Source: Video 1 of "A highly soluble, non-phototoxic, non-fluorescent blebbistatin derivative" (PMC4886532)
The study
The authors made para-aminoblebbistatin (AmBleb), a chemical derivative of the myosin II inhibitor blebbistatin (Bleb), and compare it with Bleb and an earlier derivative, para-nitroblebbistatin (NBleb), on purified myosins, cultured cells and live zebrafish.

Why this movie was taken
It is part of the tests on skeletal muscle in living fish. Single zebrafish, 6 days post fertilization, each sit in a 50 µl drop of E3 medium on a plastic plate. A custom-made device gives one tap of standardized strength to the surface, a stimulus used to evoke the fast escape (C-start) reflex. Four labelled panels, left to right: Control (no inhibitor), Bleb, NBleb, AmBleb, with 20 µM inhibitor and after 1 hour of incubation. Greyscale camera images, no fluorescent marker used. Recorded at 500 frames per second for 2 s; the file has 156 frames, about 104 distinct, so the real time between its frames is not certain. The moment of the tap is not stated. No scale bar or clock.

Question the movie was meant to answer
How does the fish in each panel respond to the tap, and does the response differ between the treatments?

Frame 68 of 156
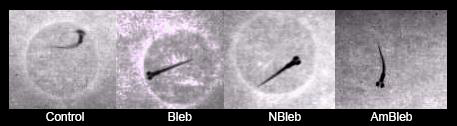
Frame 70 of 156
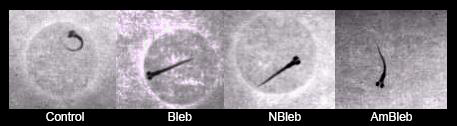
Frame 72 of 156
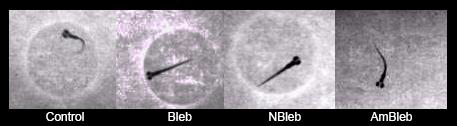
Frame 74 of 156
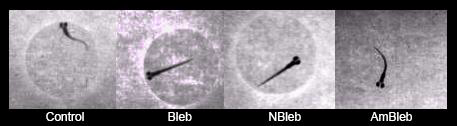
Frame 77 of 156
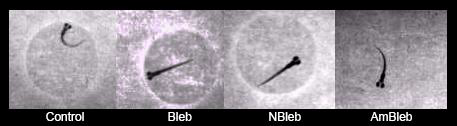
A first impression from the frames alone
A weak one-sided bend in the AmBleb fish starts with the Control's escape and moves tailward. Seen: the AmBleb trunk begins bowing outward at nearly the same frame as the Control's C-bend. It peaks at about frames 73-74 at roughly 5% of body length, and its apex shifts tailward as it fades. The Bleb and NBleb trunks shift by no more than about 1% of body length in shaken drops, which gives a rough passive comparison. Inference: hearing, hindbrain command and motor output may still work in this fish, with muscle force cut to a remnant, so the block would lie late in the pathway. The onset match assumes the authors aligned the panels on the tap; the AmBleb drop rim is out of view, so this cannot be checked in the movie.

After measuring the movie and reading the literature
Drug-weakened fish still makes a faint escape bend
In the one fish shown after an hour in a muscle-myosin inhibitor, a tap produces no escape, but the trunk still makes a one-sided bend about a quarter as large as the untreated fish's, most likely because the drug had not yet removed all muscle force.

First, what could not be tested. The claim that this bend is muscular needs a paralysed fish with the same resting curve; the claim that nerves still work needs a nerve or muscle recording. Neither exists here. The evidence is one AmBleb fish and one tap.

A startled zebrafish larva contracts one side of its trunk, folds into a C, and whips back. A myosin inhibitor should abolish this at the muscle. The AmBleb fish does not escape, but it does move. Its trunk begins to bend at frames 66-68, as the Control starts at 66, and reaches 38-42 degrees beyond its resting curve at frames 74-75, against scatter of 0.6 degrees. The Control reaches about 178 degrees and counter-bends. In the AmBleb fish mid-trunk goes one way while head and tail go the other, and the bend passes from trunk to tail however the noisy tip is trimmed. The background is still. The first reader's observation is right. The bend then returns slowly, with a plateau at about 17 degrees from frame 85 to 107 and no counter-bend.

Some measurements weaken the muscular reading. Bleb and NBleb fish also flex about 4 degrees, from frame 69; the AmBleb excess is 9-fold over the body but only 5-fold in mid-trunk; and NBleb's tiny motion also runs toward the tail. The AmBleb bend deepens an existing curve, and its drop rim and tap are out of sight. Passive flexing is therefore less likely but not excluded, and equal latency rests on the authors' alignment.

Residual muscle force remains the best explanation. The paper says AmBleb acts more slowly, probably through slower uptake, with half-inhibition at 3.2 hours at 2 uM against 0.6 for Bleb and 1.3 for NBleb. Its only escape plot shows AmBleb fish near control speed at one hour at that dose. A remnant at one hour in 20 uM fits, though that condition is not plotted. Surviving hearing and motor command are expected for a myosin inhibitor but are inferred.

The paper scores head speed alone. By that score this fish is at about 4-5% of Control, yet about a quarter of the bend survives. That speed suffers more than amplitude in weak muscle is already reported in dystrophic larvae. Larvae under another myosin inhibitor were described as unresponsive to touch.

This is a real, mostly expected remnant in one fish. What is new is only its description.

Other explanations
1. Passive bending of a paralysed, already curved fish by drop sloshing (about 16%). For: deepens the resting curve; Bleb and NBleb flex about 4 deg near the time of their drop ripples; similar onset; a dragged tail also gives a tailward shift. Against: 5 to 9 times larger than theirs; opposite motion of mid-trunk and ends; tail first lags with opposite curvature; slow hold for about 20 frames. No curved passive fish is available, so it is not excluded.
2. Spontaneous movement (about 3%). For: no tap signal in the AmBleb background. Against: needs a chance match within about 2 frames.
3. Shake, compression or splice artefact (under 1%): background still, change smooth over more than 10 frames.
4. Block at a neural step rather than muscle: not testable from motion; the known target is myosin (established knowledge), so a late block is the default.
Variant: the small Bleb and NBleb bends may themselves be weaker residual contractions. If so they are not passive controls, and the 5 to 9-fold ratio says nothing about rival 1.

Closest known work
PMC4886532 (source, opened): slow, graded loss of the tap-evoked C-start under AmBleb. Same drug and assay; gives head speed only.
PMC12180146 (passages opened): nearest outside paper. In weak-muscled dystrophic larvae, escape tail strokes are slowed in angular velocity while bend amplitude is little affected. Same: speed falls more than amplitude when muscle is weak. Differs: mutation rather than drug, and here amplitude also falls to about a quarter.
PMC4633184 (passages opened): the actin-myosin inhibitor BTS at 50 uM left larvae fully immobile and non-responsive to touch. Same class of block; no remnant reported.
PMC7645368 (passages opened): AmBleb used in zebrafish as a direct inhibitor of contraction; no escape kinematics in the passages read.
Left as new: only the description of a residual bend in this one fish at 20 uM, 1 h.

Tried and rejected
Camera or plate shift. Tap time from AmBleb background: no signal, although Bleb rises at frames 65-70 and NBleb at about 64-73. Panel-wide frame differences missed the AmBleb bend under codec noise, so midlines were tracked. Control head angle from the darkest blob failed in blurred frames and was replaced. Time base: a roughly 10-frame brightness period and the paper's roughly 14 deg/ms head speed suggest 2-4 ms per frame, not secure. My first statement that Bleb and NBleb were 'about one tenth' is narrowed: it holds for the whole body, but mid-trunk is about one fifth. The tailward shift as proof of a neural wave is dropped, because NBleb's tiny motion has a similar order. Curvature beyond arc 36 was unreliable and is excluded.

